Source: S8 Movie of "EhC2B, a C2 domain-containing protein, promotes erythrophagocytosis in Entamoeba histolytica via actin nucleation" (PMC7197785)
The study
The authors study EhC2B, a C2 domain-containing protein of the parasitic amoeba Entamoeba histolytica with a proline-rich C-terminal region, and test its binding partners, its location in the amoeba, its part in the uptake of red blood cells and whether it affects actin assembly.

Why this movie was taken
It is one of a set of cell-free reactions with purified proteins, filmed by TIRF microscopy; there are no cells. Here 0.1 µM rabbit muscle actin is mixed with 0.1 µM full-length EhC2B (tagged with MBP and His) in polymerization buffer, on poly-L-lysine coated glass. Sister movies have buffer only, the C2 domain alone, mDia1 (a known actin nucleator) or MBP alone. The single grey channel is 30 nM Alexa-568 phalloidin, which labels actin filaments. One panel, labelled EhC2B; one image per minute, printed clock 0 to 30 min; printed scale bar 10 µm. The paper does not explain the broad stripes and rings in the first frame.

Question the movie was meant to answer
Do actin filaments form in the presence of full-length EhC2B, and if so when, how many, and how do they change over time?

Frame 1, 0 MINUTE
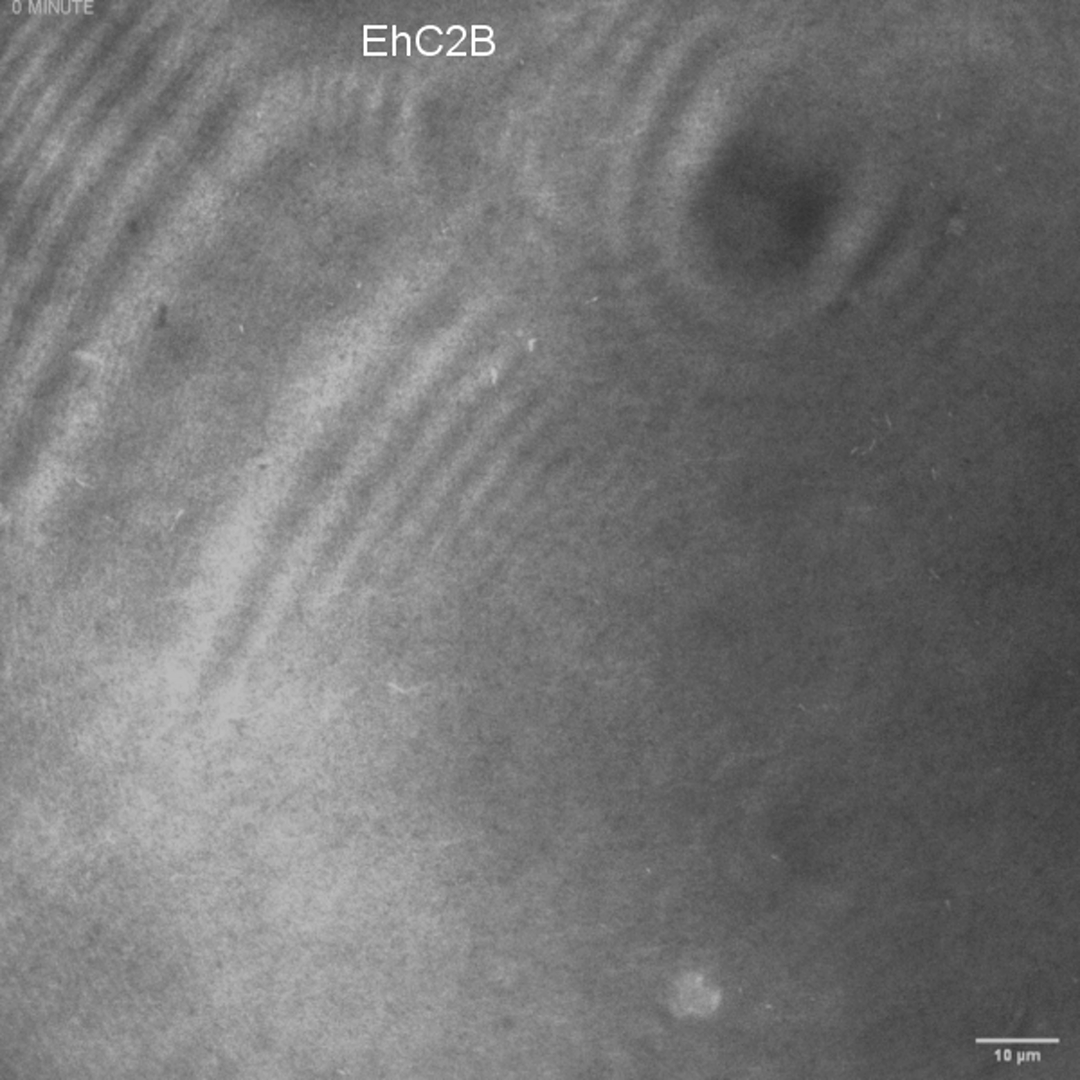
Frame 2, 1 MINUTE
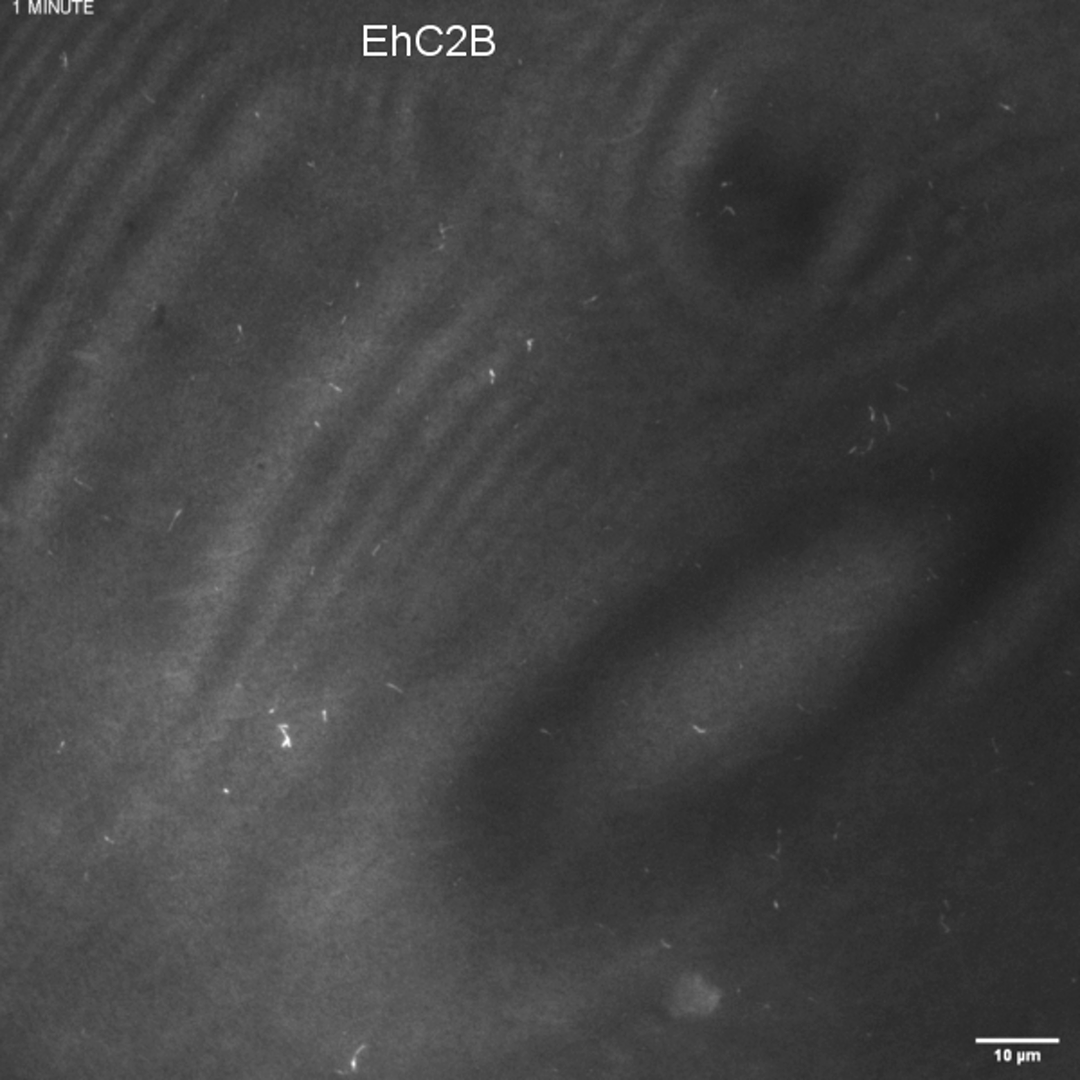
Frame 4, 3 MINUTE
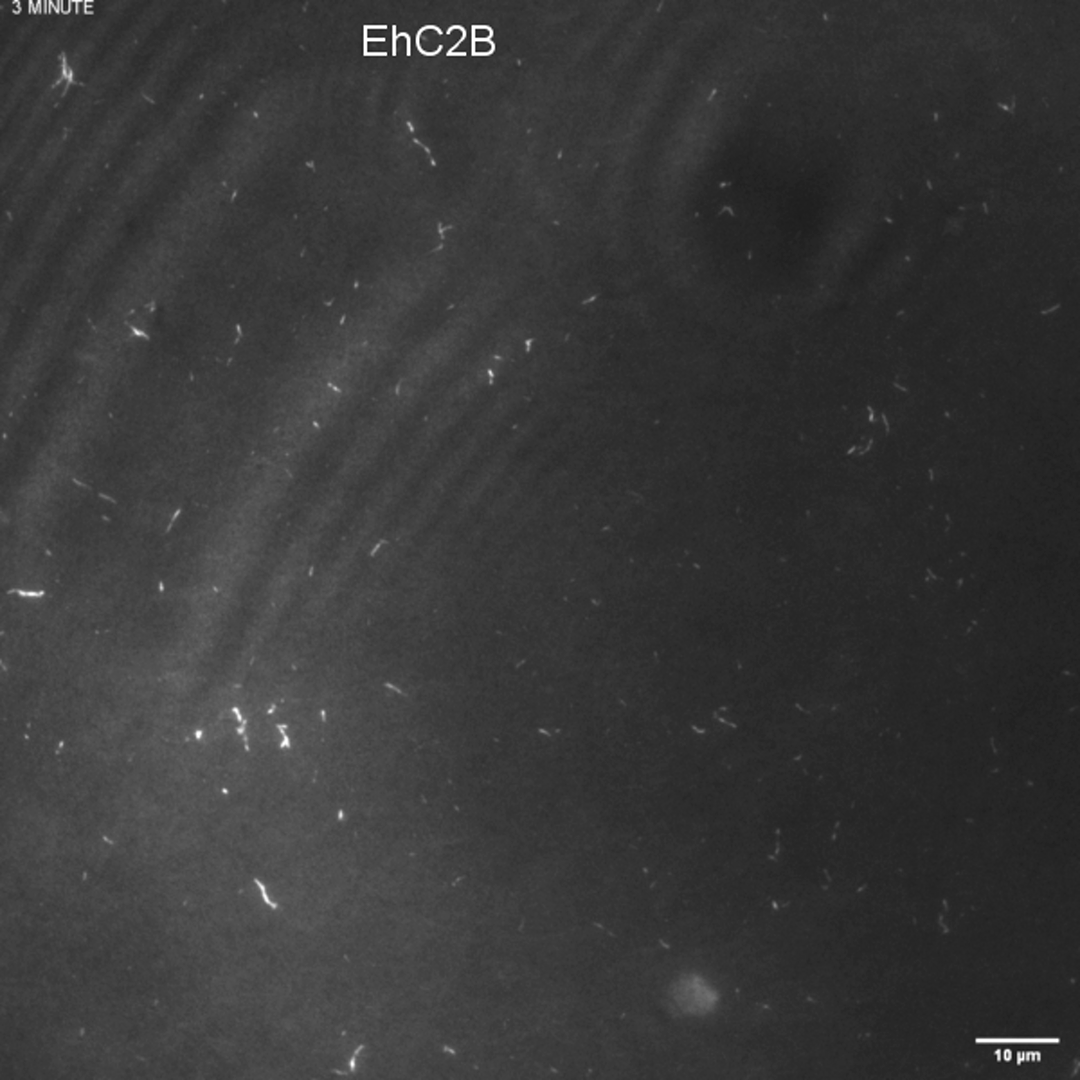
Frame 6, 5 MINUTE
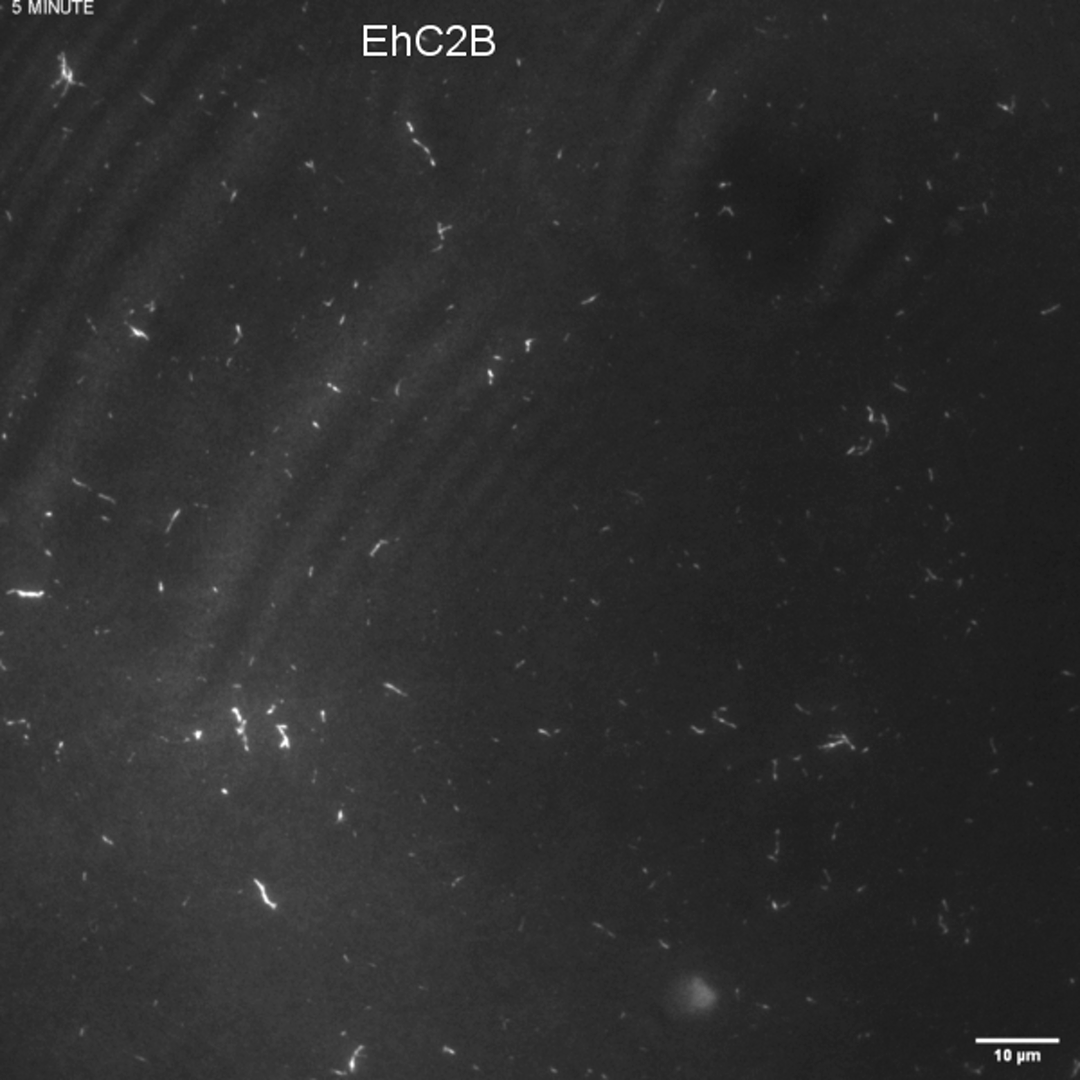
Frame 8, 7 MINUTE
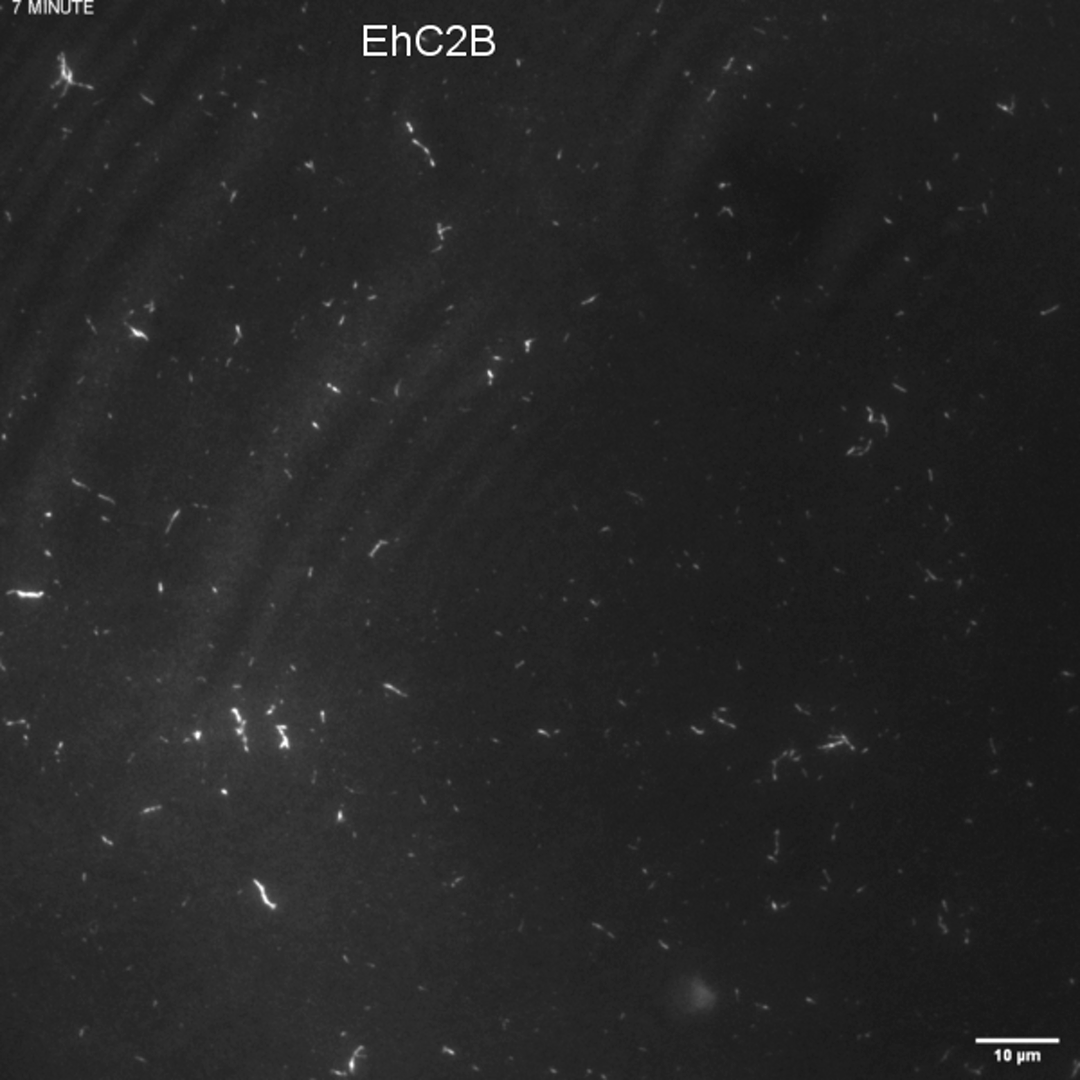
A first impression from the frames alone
Two populations of assembled actin: short pieces that brighten in place over minutes, and long filaments that arrive whole. Seen: most pieces that appear in the first 5–6 minutes are tiny, stay fixed and brighten gradually, whereas rods and threads of several micrometres appear at nearly full brightness within one frame. Known: elongation at 0.1 µM actin is at most about 0.2 µm per minute, so the long ones assembled elsewhere and landed. Inference: the slow class may mark nucleation on EhC2B adsorbed to the glass, giving short seeds that stop early. If so, EhC2B would act at a surface rather than only in solution, which would suit a C2-domain protein that probably works at a membrane. Slow phalloidin labelling, clearing haze and piecemeal landing are real alternatives.

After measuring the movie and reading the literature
Actin specks and rods brighten on one clock
In this cell-free movie the small actin specks do brighten over the first six minutes, but 18 of 20 pieces that landed in one step early on, nearly all longer than 1 µm, also kept brightening afterwards on a shared clock, so slow brightening does not single out short filaments growing on the glass.

The question was whether the movie holds two kinds of assembled actin: short pieces that grow on the glass and long ones that arrive finished. What cannot be tested comes first. EhC2B is invisible here and actin is seen only through phalloidin, so nucleation on adsorbed protein is neither shown nor excluded.

The slow brightening is real: 55 of 67 traceable short pieces take four minutes or more, while 0 of 67 synthetic steps with the same noise do. One-step landing is also real, in 18 of 61 pieces longer than 2 µm.

The division by length is what fails. Early pieces longer than 2 µm rise almost as those below 1 µm do, from about half at frame 3 to full at frames 7-8. The best evidence is an internal standard: 20 pieces that landed in one step in frames 2-5. Eighteen kept brightening by over 10%. The earlier they landed, the dimmer they started (rho .78), and a clock-locked curve predicts them better than an age-locked one in 16 of 20. Nine later landers started near full brightness. Only one of the 20 was under 1 µm, so applying this curve to short spots is an inference.

Dividing by the curve cuts clearly gradual short pieces from 88% to 37% (n=59), within the 36-60% left in the other classes. A real residual therefore remains, in long and short alike. In 48 objects measured, mostly longer than 1.2 µm, outlines did not lengthen.

Some results lean the other way. Arrivals after frame 9 were long in 9 of 61 cases but short in 1 of 67, and brightness-matched samples are too small to exclude a modest length effect. Local haze did not predict early brightness, which weakens the haze account. Six of 29 early buffer pieces did gain over 10%.

Across sister movies, gradual pieces number 275 of 284 with mDia1, 33 of 91 with the C2 domain, 9 of 33 with MBP and 4 of 51 with buffer. That is one movie per condition. Slow rise is thus not specific to EhC2B. Haze clearing, slow phalloidin binding and general growth or bundling stay open; mDia1 rises without losing haze, most early buffer pieces do not rise.

The paper shows cropped stills and bulk curves in Fig 5 and S9 Fig, without spot kinetics in the parts read. It already proposes nucleation beneath the membrane. The lesson is methodological: early intensity in this movie should not be read as filament growth.

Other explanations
1. Adsorbed EhC2B nucleates short seeds that stop early (about 6%). For: residual slow rise in 37% of short pieces (n=59), many fixed spots, fewer gradual pieces in buffer (4 of 51). Against: long pieces have the same residual (39-44%), and mDia1 shows it in 275 of 284. Decisive test, labelled EhC2B with directly labelled actin, cannot be run here.
2. Slow phalloidin binding as main cause (about 30%). For: 30 nM probe to 100 nM actin; slow association is established knowledge, not checked here; labelling in solution would also be clock-locked; mDia1 rises at fixed width for 10 min or more. Against: 23 of 29 early buffer pieces do not rise by more than 10% in the next 5-7 min.
3. Clearing haze or illumination as main cause (about 40%). For: timing matches the background fall; buffer background hardly changes (45 to 39). Against: early brightness does not track local haze (rho -.05, p .45); mDia1 rises without losing haze.
4. Slow growth or bundling of actin on all pieces, short and long (about 15%). For: residual after correction; mDia1. Against: no lengthening in the 48 objects measured; bundling not tested.
5. Focus drift (under 10%): spot width is not broader early (1.03 then 1.35 pixels, 1.6 later).
6. Smoothing by the file (under 5% alone): noise autocorrelation .035 in S8. Suppression of dim spots by compression remains untested.
7. Piecemeal landing: seen in at least one object (frames 4 and 10); share not counted.

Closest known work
Nearest opened: PMC7197785 (source, opened), same protein and movies; it reports filament number, not rise kinetics. PMC12305204 (opened by passages): substoichiometric fluorescent phalloidin labels filaments unevenly; same probe class, but pre-labelled washed filaments, so it supports a labelling confounder in general and not this time course. Left as new: only the measured clock-locked brightening of landed pieces in this movie, a methodological point. Abstract only, not opened: PMC3762362 (single-molecule imaging of WASP and Arp2/3 in branch formation; different proteins) and PMC6679068 (copine A, a C2-domain protein that interacts with actin filaments).

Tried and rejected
Focus change (spot width). Stage drift (registered; at most about 5 pixels in S8). Temporal smoothing. Saturation (at most 22 pixels in S8). Local haze dependence (none). Inconclusive: pixel noise against background as a test of display gain. Not testable: length growth of short isolated spots (n=3); compression of synthetic steps (no encoder). Discarded: a second Fisher table in a check was wrongly built and is not used.

